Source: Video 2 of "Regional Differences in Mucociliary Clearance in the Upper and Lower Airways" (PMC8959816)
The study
The authors film fluorescent beads on the airway surface of freshly euthanised mice to study mucociliary clearance (MCC), the transport of mucus and particles by beating cilia, in the posterior nasopharynx (PNP, the nasal region dorsal to the soft palate) and in the trachea.

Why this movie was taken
In other preparations beads were introduced through the anterior nasal cavity and viewed through the intact PNP. Here the PNP was opened (ventral epithelial layer removed) and dry 3 µm fluorescent beads were aerosolized directly onto the ciliated surface, to test whether the transport pattern depends on how beads are delivered. Single greyscale view under a dissecting scope; bright spots can be beads, cilia are not labelled. The mouse is probably wild-type C57BL/6N (not stated for this movie). Opened preparations were humidified and usually kept at 37 °C. Printed label: "MCC of beads aerosolized on the open PNP". Scale bar 500 µm. No clock; frame interval and playback speed not stated. Anatomical structures and orientation are not labelled.

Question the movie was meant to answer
What do beads placed directly on the opened PNP do over time: whether they move, along what paths, how their speeds compare, and how they are grouped?

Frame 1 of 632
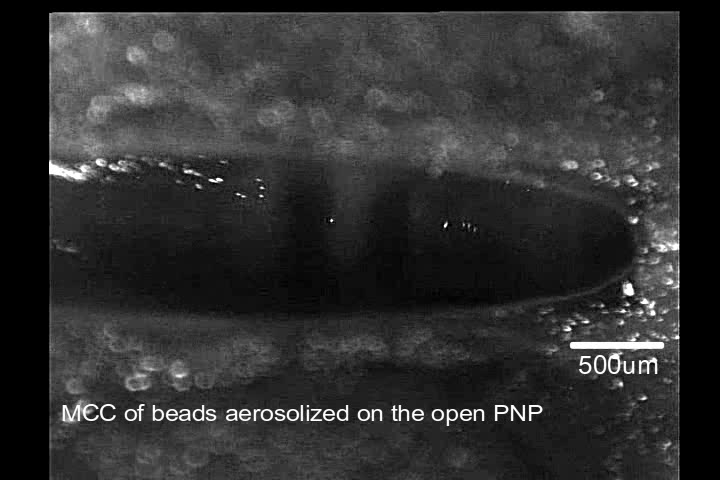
The posterior nasopharynx carries air and mucus from the nose toward the throat. Its lining includes multiciliated cells, whose cilia beat in a thin periciliary liquid, and secretory cells that supply mucus. In airways generally, the cilia of neighbouring cells beat in coordinated waves, and planar polarity aligns their power strokes so that the surface layer moves in one direction. This can continue for a while after death if the tissue stays warm and moist, because each cell uses its own ATP. Here the ventral epithelium is gone and dry 3 µm beads have landed directly on the remaining surface, so their paths will report local ciliary transport without the route through the anterior nose.

The long, dark trough with a rounded end is probably the opened nasopharyngeal channel, bordered by cut tissue. Few beads lie within it: a streak of clusters along one side wall, a lone bead, and a short row of small spots nearer the rounded end. Many more sit on the surrounding tissue, where blurred rings mark beads outside the focal plane. The uneven grouping could reflect patchy deposition or transport already under way. One frame cannot show movement, so cilia-driven flow and its direction remain untested.

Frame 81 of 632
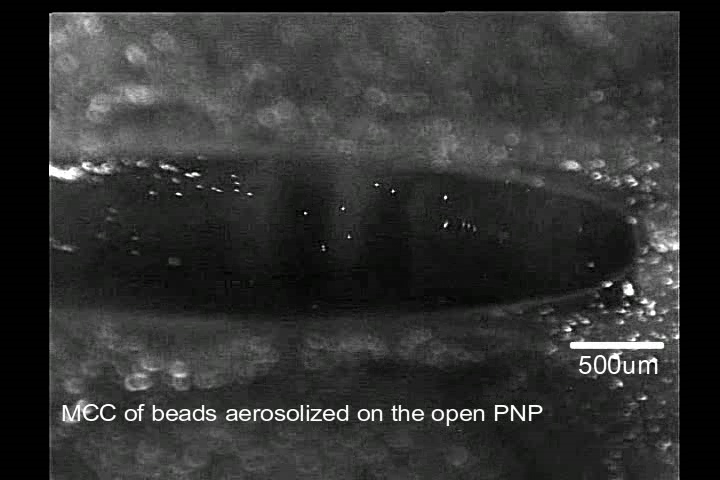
The nasopharyngeal lining is carrying beads away from the channel's rounded end, most likely by coordinated ciliary beating. The lone bead and the rear part of the wall-side group each advance roughly 120-140 µm in the same direction, drifting slightly toward that wall. The leading beads, nearest the bright wall-side mass, advance progressively less, down to about 50 µm, and look blurred. Drag or thicker mucus may slow them there, or the surface may tilt out of the focal plane and hide part of their path. The steady, shared direction argues against diffusion. Passive drainage remains possible, but the surrounding tissue barely moves, which argues against the whole preparation shifting.

The short row nearer the rounded end stays put, although a bead that lands still closer to that end drifts with the stream. The row's spots may therefore be stuck to tissue, on a non-ciliated patch, or fixed features rather than beads. New spots appear out in the channel, some blurred, probably aerosolized beads still landing. Several, once in focus, join the same drift, so delivery appears to be continuing while clearance is under way.

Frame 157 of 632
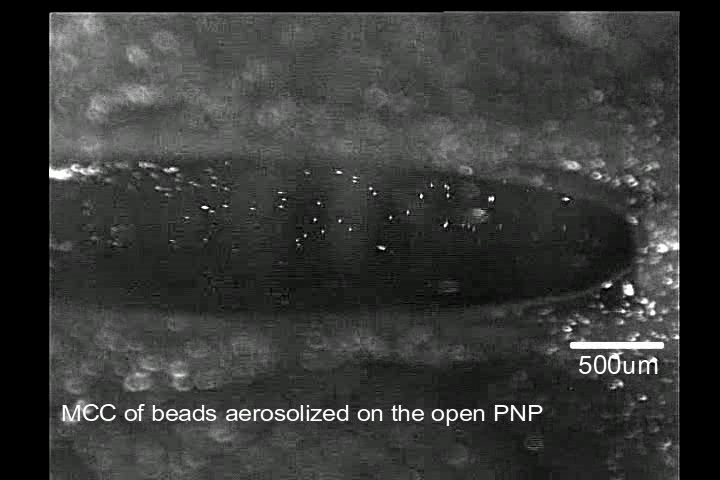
The lining keeps carrying beads away from the rounded end at almost the same pace as before. The lone bead, other mid-channel beads and the rear of the wall-side group each advance about 110-130 µm, still drifting slightly toward that side wall. Their similar speeds suggest that many ciliated cells share one beat direction and drive a common surface layer. The leading wall-side beads again slow as they near the bright mass, advancing only 50-100 µm, so the even pace does not extend into that corner. Steady speed over two intervals favours ciliary drive over a brief draining current, though it does not exclude drainage.

Delivery continues, and the channel now holds many more beads. Brief streaks are probably dry beads moving through the air as they settle. Several beads that have come into focus then join the drift without an obvious delay, including one nearer the rounded end, so the surface probably captures particles quickly. They travel mostly as separate beads, while those ahead line the side wall more densely, as expected where converging paths also slow down. The short row remains fixed, supporting attachment or a tissue feature.

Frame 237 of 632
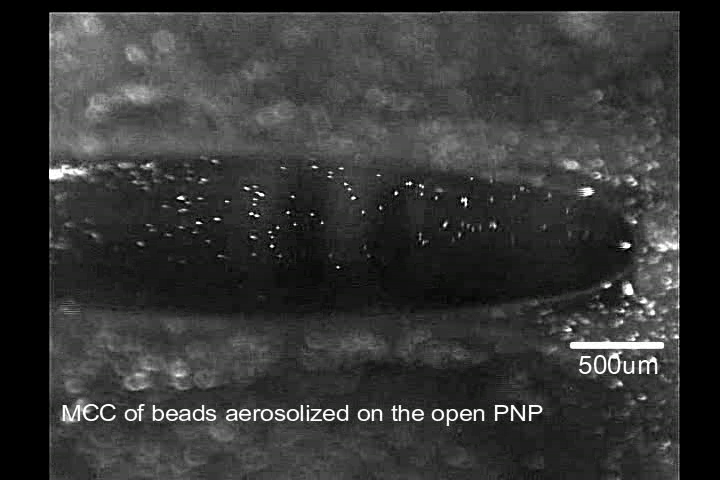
The lining is still moving most of its surface layer as one coherent sheet. Beads from mid-channel to well back toward the rounded end advance about 130-140 µm, much as in earlier intervals, while those nearing the bright mass on the exit-side wall cover less than half that. Progress is steady, and neighbouring beads largely keep their arrangement. This fits many ciliated cells continuously driving a shared mucus or liquid layer and makes a brief draining current less likely.

The paths also bend. Beads nearer the rounded end run almost parallel to the channel, whereas those farther along drift up to about 50 µm toward the dense side wall. Local beat orientation probably steers them, though the tissue's slope or fluid depth could contribute.

Dry beads keep landing, and a newly arrived pair joins the stream, keeping its spacing. The short row gains a member: a bead riding the stream at steady speed reaches its upstream end and stops there within a few frames, while others pass alongside. The site therefore arrests beads, probably by adhesion or locally absent drive. A few much fainter beads on the opposite side also advance near the stream's pace, so the layer moves there too.

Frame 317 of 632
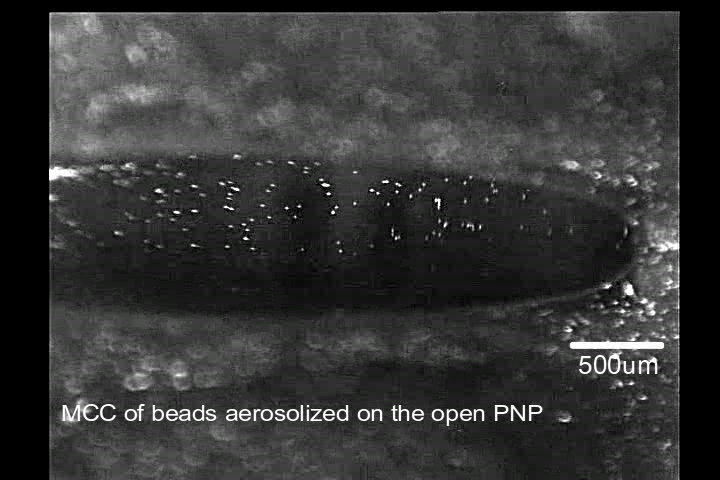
The lining continues to move its surface layer as one field, and the flow extends to the rounded end. Beads from mid-channel back to the short row and somewhat beyond advance about 125-140 µm, and the curved chain and groups largely keep their shapes, so the cilia beneath are probably sustaining an even drive, with no sign yet of fatigue or of slowing as more beads land. Closer to the rounded end the pace falls: a bead there covers about 100 µm, and one newly come off the rim moves at only about 1 µm per frame.

Transport also differs across the channel. Beads against the exit-side wall advance roughly 40-110 µm, least beside the brightest mass, probably because drag, mucus thickness or beat direction differs there, though foreshortening on a sloping wall would look similar. Beads farther out still converge on that wall, so this slowing could help crowd them there.

The short row stays fixed while a travelling pair passes through its line. The spot most recently added brightens as the pair goes by, so another bead may have lodged. Faint beads on the sparse side, including one well past the midline, keep the stream's pace.

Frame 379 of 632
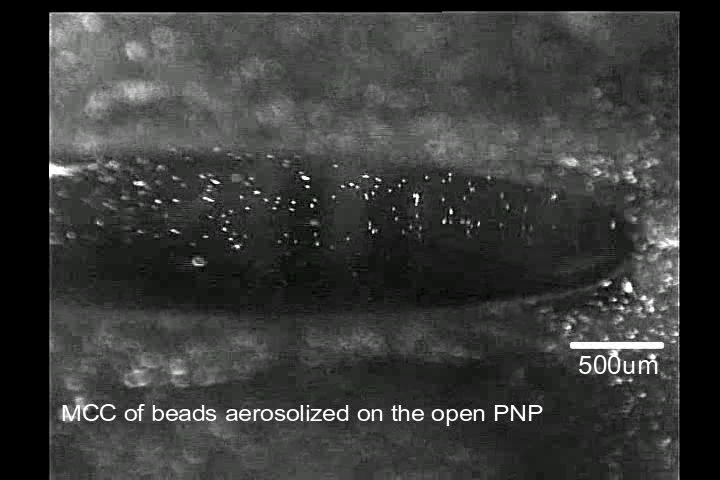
The lining keeps its ciliary drive steady. Most beads advance about 105-120 µm over this interval, which spans fewer frames than the previous ones, so the pace is unchanged. The paired beads in mid-channel and the bright cluster behind them keep their spacing, as expected if they ride one shared layer. Nearer the exit side, paths still bend about 45 µm toward the dense wall, probably following local beat orientation. The whole preparation, tissue included, is also displaced about 15 µm toward that wall in this frame, which exaggerates the apparent bend.

Many wall-side beads move nearly as fast as the central stream; only those approaching the brightest mass slow clearly. A bead at the rounded end advances only about 65 µm, perhaps because drive is weaker there or the surface slopes.

The short row remains fixed to the tissue and shifts with it in this frame, while stream beads pass across its line. That supports beads lodged on a local sticky or undriven spot. Beads still land. On the opposite side beads look several times dimmer, but those that can be followed, one of them in the outer part, advance at the full pace, so that half carries beads too.

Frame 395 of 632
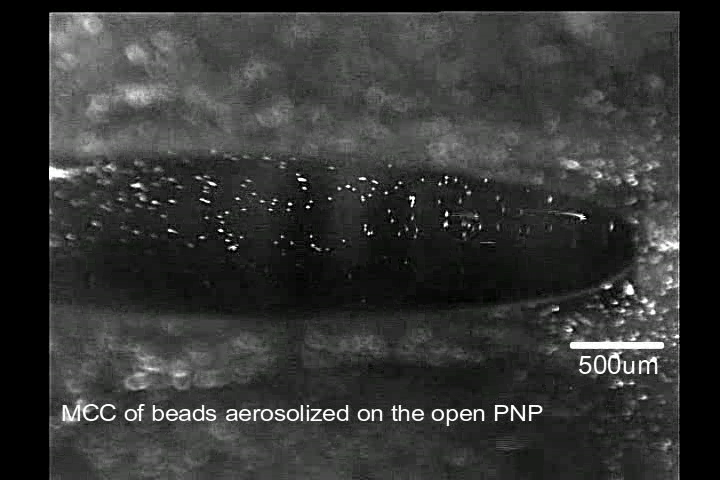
The lining keeps the same ciliary drive. Over this much shorter interval, beads from mid-channel to near the rounded end advance roughly 20-25 µm, as the earlier pace predicts. The bright mid-channel cluster and its neighbours keep their arrangement, consistent with a shared surface layer. The bead at the rounded end moves only about 10-15 µm, which supports weaker drive or poorer coupling to the layer there, though a sloping surface could also shorten its apparent path. Many beads shift slightly away from the dense wall, but the tissue shifts back by the same amount, so this is movement of the preparation, not a change in beat direction.

Arrival does not always end in visible capture. A blurred bead over the sparse side sharpens, then disappears within a few frames. It was probably carried off in air before touching the mucus, although a bead landing on that dim side could also fade from view. A new streak near the rounded end is probably another airborne bead. Faint beads already on the sparse side advance about 30 µm, at least the stream's pace, so the surface layer is moving there as well.

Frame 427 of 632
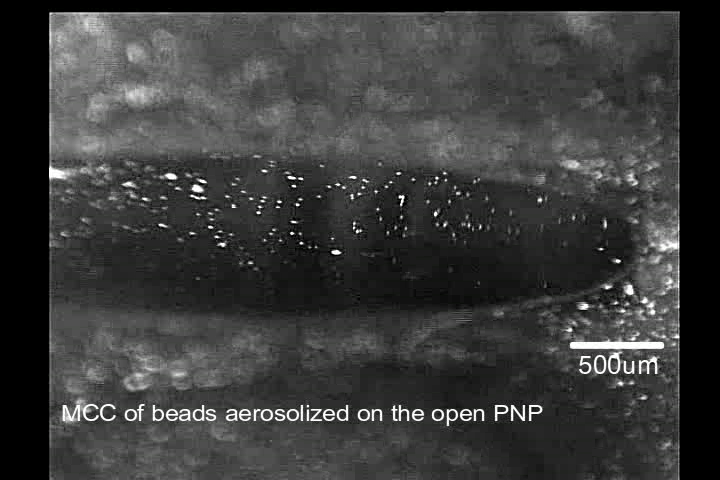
The lining keeps its ciliary drive steady as more beads land. Beads from the exit side to near the rounded end advance about 50-60 µm, as the earlier pace predicts for this interval. The bright mid-channel cluster and its neighbours keep their arrangement, so the cells beneath are probably still driving one shared layer. Beads nearer the exit side drift roughly 20 µm toward the dense wall again, supporting preparation movement, not a beat change, as the cause of the brief opposite shift.

The bead at the rounded end covers only about 30-35 µm. It has now lagged for three intervals, which makes a lasting local difference in drive, coupling or surface slope more likely than chance.

Aerosol delivery continues in bursts. Of two bright arrivals near the dense wall, one is already drifting with the stream and the other is too recent to judge, while spots near the rounded end change position too abruptly for ciliary transport and are probably airborne. Several faint beads past the midline, one of them in the outer part of the sparse side, advance about 60 µm along paths parallel to the rest. The layer there moves at full pace, and the side looks emptier partly because its beads are dim.

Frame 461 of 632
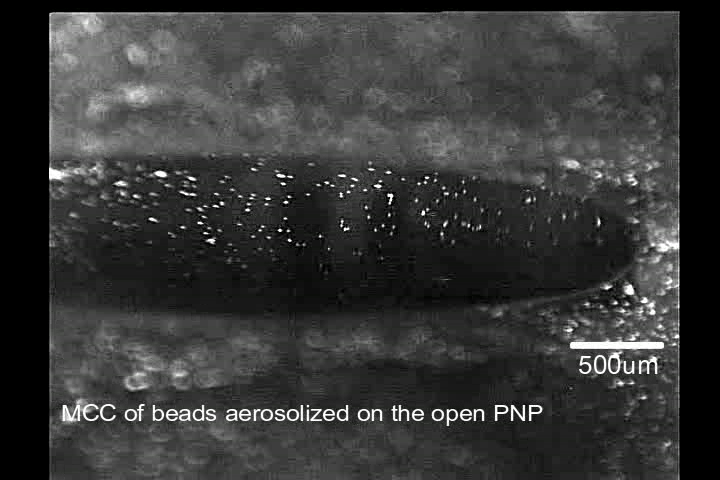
The lining keeps its ciliary drive steady. Beads from the exit side to near the rounded end advance about 50-60 µm, almost exactly as in the previous interval. The bright mid-channel cluster keeps its shape, so the cells beneath are probably still moving one shared layer. Exit-side beads again bend roughly 20-30 µm toward the dense wall, which makes local beat orientation a likely cause. The bead at the rounded end again covers only about 35 µm, so its lag looks persistent.

The surface layer captures both bright arrivals near the dense wall. One moves smoothly with the stream throughout. The other first slides briefly toward the rounded end while bright and blurred, as an airborne bead would, then sharpens within a few frames into an ordinary small bead and is carried off with its neighbours. Landing therefore ends free drift almost at once. Other bright spots and a blurred ring over the sparse side come and go and were probably airborne, but about a dozen faint beads past the midline advance about 60 µm, matching the stream.

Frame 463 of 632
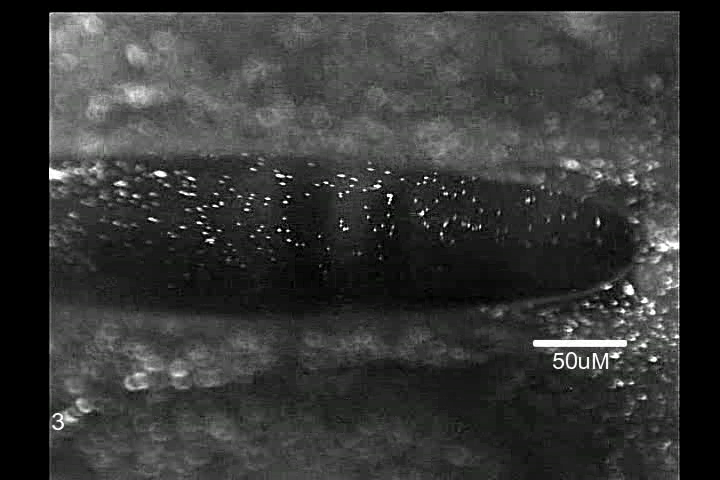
The lining keeps transporting beads without a pause. In two frames beads move only a fraction of their own width, too little to see for any one bead, but the mid-channel field as a whole shifts about 3-4 µm away from the rounded end while the tissue stays still. That is the step the earlier pace of about 1.7 µm per frame predicts. The bright mid-channel cluster, the beads around it and the bead at the rounded end keep their spacing, as expected for one shared layer over so short a time. A thin streak over the sparse side has nearly vanished, most likely an airborne bead passing by.

The bar is now labelled "50uM" at the same length and magnification, and the caption has given way to a "3". I keep 500 µm, because 50 µm would make this channel only about 80 µm wide, implausible for a mouse nasopharynx, and would cut every speed tenfold. The beads continue without a jump, so only the annotation has changed.

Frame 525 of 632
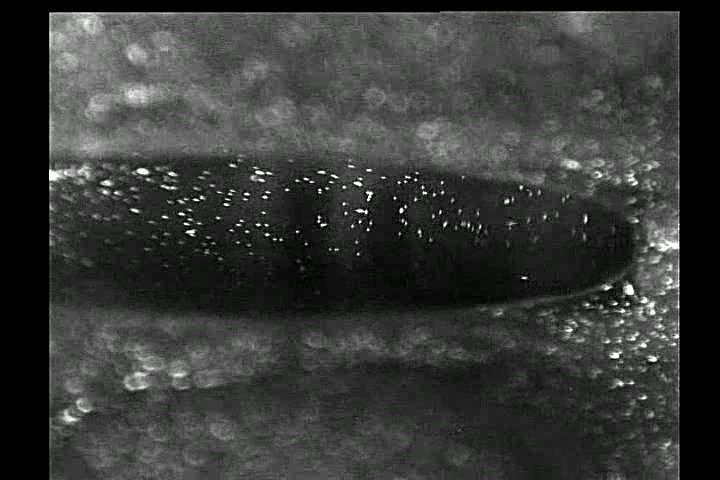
The lining's cilia keep driving the surface layer at the same pace. From the exit side to about two-thirds of the way back to the rounded end, beads advance roughly 95-110 µm, or 1.6-1.8 µm per frame. The bright pair in mid-channel and the cluster behind it keep their arrangement, so the layer moves with little internal shear. Faint beads past the midline advance about as far, roughly 110-120 µm, so the drive spans more of the channel's width than the bright beads suggest. Exit-side beads away from the wall again bend about 40 µm toward it, while the tissue barely shifts, so the bend belongs to the flow.

The bead at the rounded end covers only about 70 µm, still roughly two-thirds of the stream's pace, supporting locally weaker drive, poorer coupling or a sloping surface.

One bright arrival near the sparse side's rim soon vanishes and was probably airborne. Another there now is still moving several times faster than the stream, so it is too recent to show capture.

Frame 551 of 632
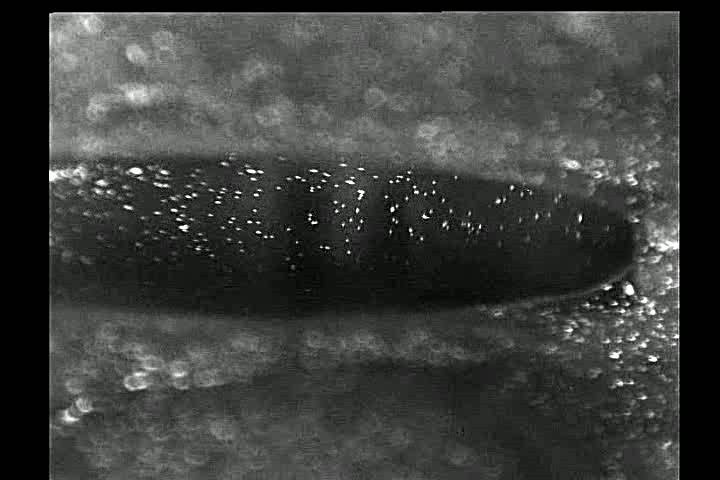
The lining's cilia keep driving the surface layer at the same pace. Beads from the exit side through mid-channel advance about 40-47 µm, again roughly 1.7 µm per frame. The bright mid-channel pair and the clusters on either side keep their arrangement, so neighbouring patches of cilia are probably still well matched. Exit-side clusters away from the wall bend about 20 µm toward it, while beads already near it run almost parallel to it.

The bead at the rounded end covers only about 30 µm, and beads just ahead of it are intermediate. The pace thus recovers gradually over roughly the last half millimetre of the channel, which fits a graded change in slope, drive or coupling better than one weak patch.

Faint beads past the channel's midline advance about 45 µm, the full pace, and a faint bead far out on the sparse side keeps up with them, so the moving layer spans most of the width. The recent arrival near the sparse side's rim slows sharply and then fades from view within a few frames. It may have landed and dimmed, or left the focal plane.

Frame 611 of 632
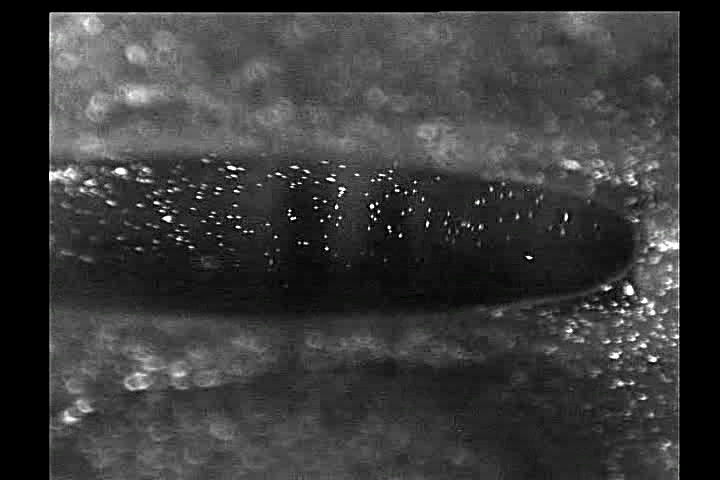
The lining's cilia keep driving the surface layer at an almost unchanged pace. Beads in mid-channel advance roughly 95-110 µm, and faint beads past the midline toward the sparse side advance at least as far. The moving layer there therefore keeps full pace. The bright pair and nearby clusters hold their arrangement, so neighbouring ciliated patches still seem well matched.

The ends lag. Beads near the dense wall at the exit side cover only about 65-80 µm and slow further as they near the brightest mass, which stays in place but has not grown brighter despite the beads arriving. Drag, thicker mucus or a wall sloping out of focus could explain the slowing, but steady accumulation in that mass is not evident. The bead at the rounded end covers about 70 µm, again below the stream's pace.

Spots over the sparse side near the rounded end appear at positions too far apart for the stream's speed, so they were probably airborne. The bright one there now is too recent to show capture.

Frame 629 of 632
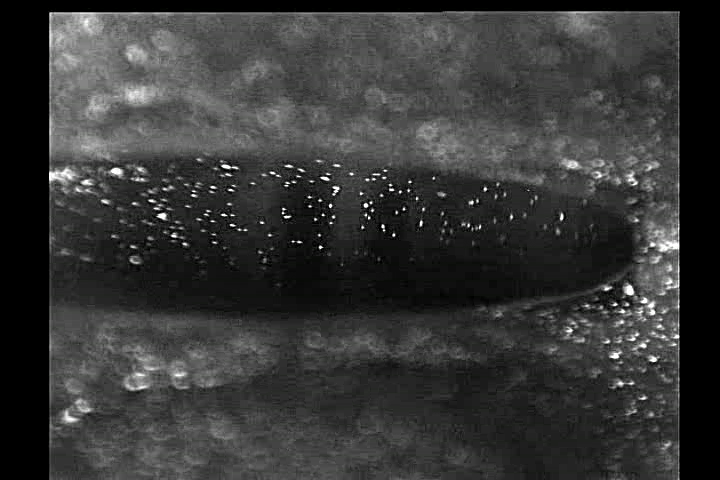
The lining's cilia keep driving the surface layer at the same pace to the end of this record. Beads from mid-channel back toward the rounded end advance about 25-35 µm, again near 1.7 µm per frame, and faint beads past the midline match them. The bright pair and its neighbouring clusters hold their spacing, so the ciliated patches beneath probably remain well matched. Toward the exit, clusters away from the dense wall still bend about 10-15 µm toward it. Beads against that wall move less, near 20 µm.

The bright bead that set out from the rounded end covers about 25 µm and is now closer to the stream's pace, while newer beads behind it still lag. The slowness therefore belongs to the place, not to that bead, and beads speed up as they leave it.

The bright arrival over the sparse side at first outruns the stream, then slows, dims sharply and creeps along as a faint bead, so the surface has probably captured it. This shows how landed beads on that side can be overlooked. One blurred arrival near the dense wall still outruns the stream, and another past the midline has only just come into focus, so neither shows capture.

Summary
The opened nasopharynx behaves like a living conveyor. Multiciliated cells, beating in a shared direction, probably drive a mucus layer that captures beads and carries them away from the channel's rounded end. The cilia are not visible, so their role is inferred from steady, directed bead movement while the surrounding tissue stays nearly still. A companion movie of another nasopharynx labels a moving mucus blanket, which fits beads riding one layer.

At frame 1, beads within the channel were few and mostly beside one side wall. By frame 81 they were moving, and beads landing later joined the stream within a few frames. From then to frame 629, most kept moving at about 1.8 µm per frame as the channel filled, showing no sign of fatigue or overload. Paths ran nearly parallel to the channel near the rounded end, then bent toward the dense wall. The apparent pace was slower at the rounded end and beside the exit-side wall. Passive drainage is less likely given this steadiness, but not excluded.

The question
The movie answers this largely. Directly deposited beads are captured and move together away from the rounded end (frames 81-629), along parallel paths that bend toward one wall (frames 237, 427, 525). Most share a similar speed, within about 10% in mid-channel. Fainter beads past the midline keep the same pace (frames 237-629), including one far out on the sparse side, so the layer moves across most of the width. The exceptions are slower beads at the two ends of their visible path and a few stuck beads. Beads travel mostly singly, in pairs or in small clusters that keep their spacing (frames 379-629), so much of the grouping probably reflects where they landed.

In the companion movie of an intact nasopharynx, beads introduced through the nose also travel in one direction, but more often as clumps and strings. Transport is thus directed after either delivery route, while grouping differs. Absolute speed and anatomical direction remain unknown, so the two rates cannot be compared.

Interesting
1. Paths converge on one wall, where beads slow smoothly from about 1.7 to 0.6 µm per frame and blur as they near a bright mass. The mass does not grow; its brightest core shrinks to about a third. Thick mucus could slow beads there, but a surface curving out of focus would give the same slowing. The bend and slowing are fairly certain; their cause is not. A height map and tilting the preparation would test slope and drainage, and staining basal feet and mucins would test beat orientation and mucus build-up.

2. Beads start from the rounded end at about 1 µm per frame and reach full pace after roughly half a millimetre. Several beads repeat this, so it belongs to the place. Cilia there may be sparse or weakly coupled to the layer, or the surface may slope. High-speed beat imaging, acetylated-tubulin staining and a height map would separate these.

3. A short row of spots stays fixed to the tissue throughout while beads stream past. A travelling bead stopped at its upstream end near frame 227 and was still there at the end. I am confident that this site arrests beads, but not why. It could be a non-ciliated patch or an anchored mucus strand; in piglet trachea, goblet-cell mucin is suggested to anchor mucus bundles (PMC5596833). Staining the site for cilia and mucins would tell.

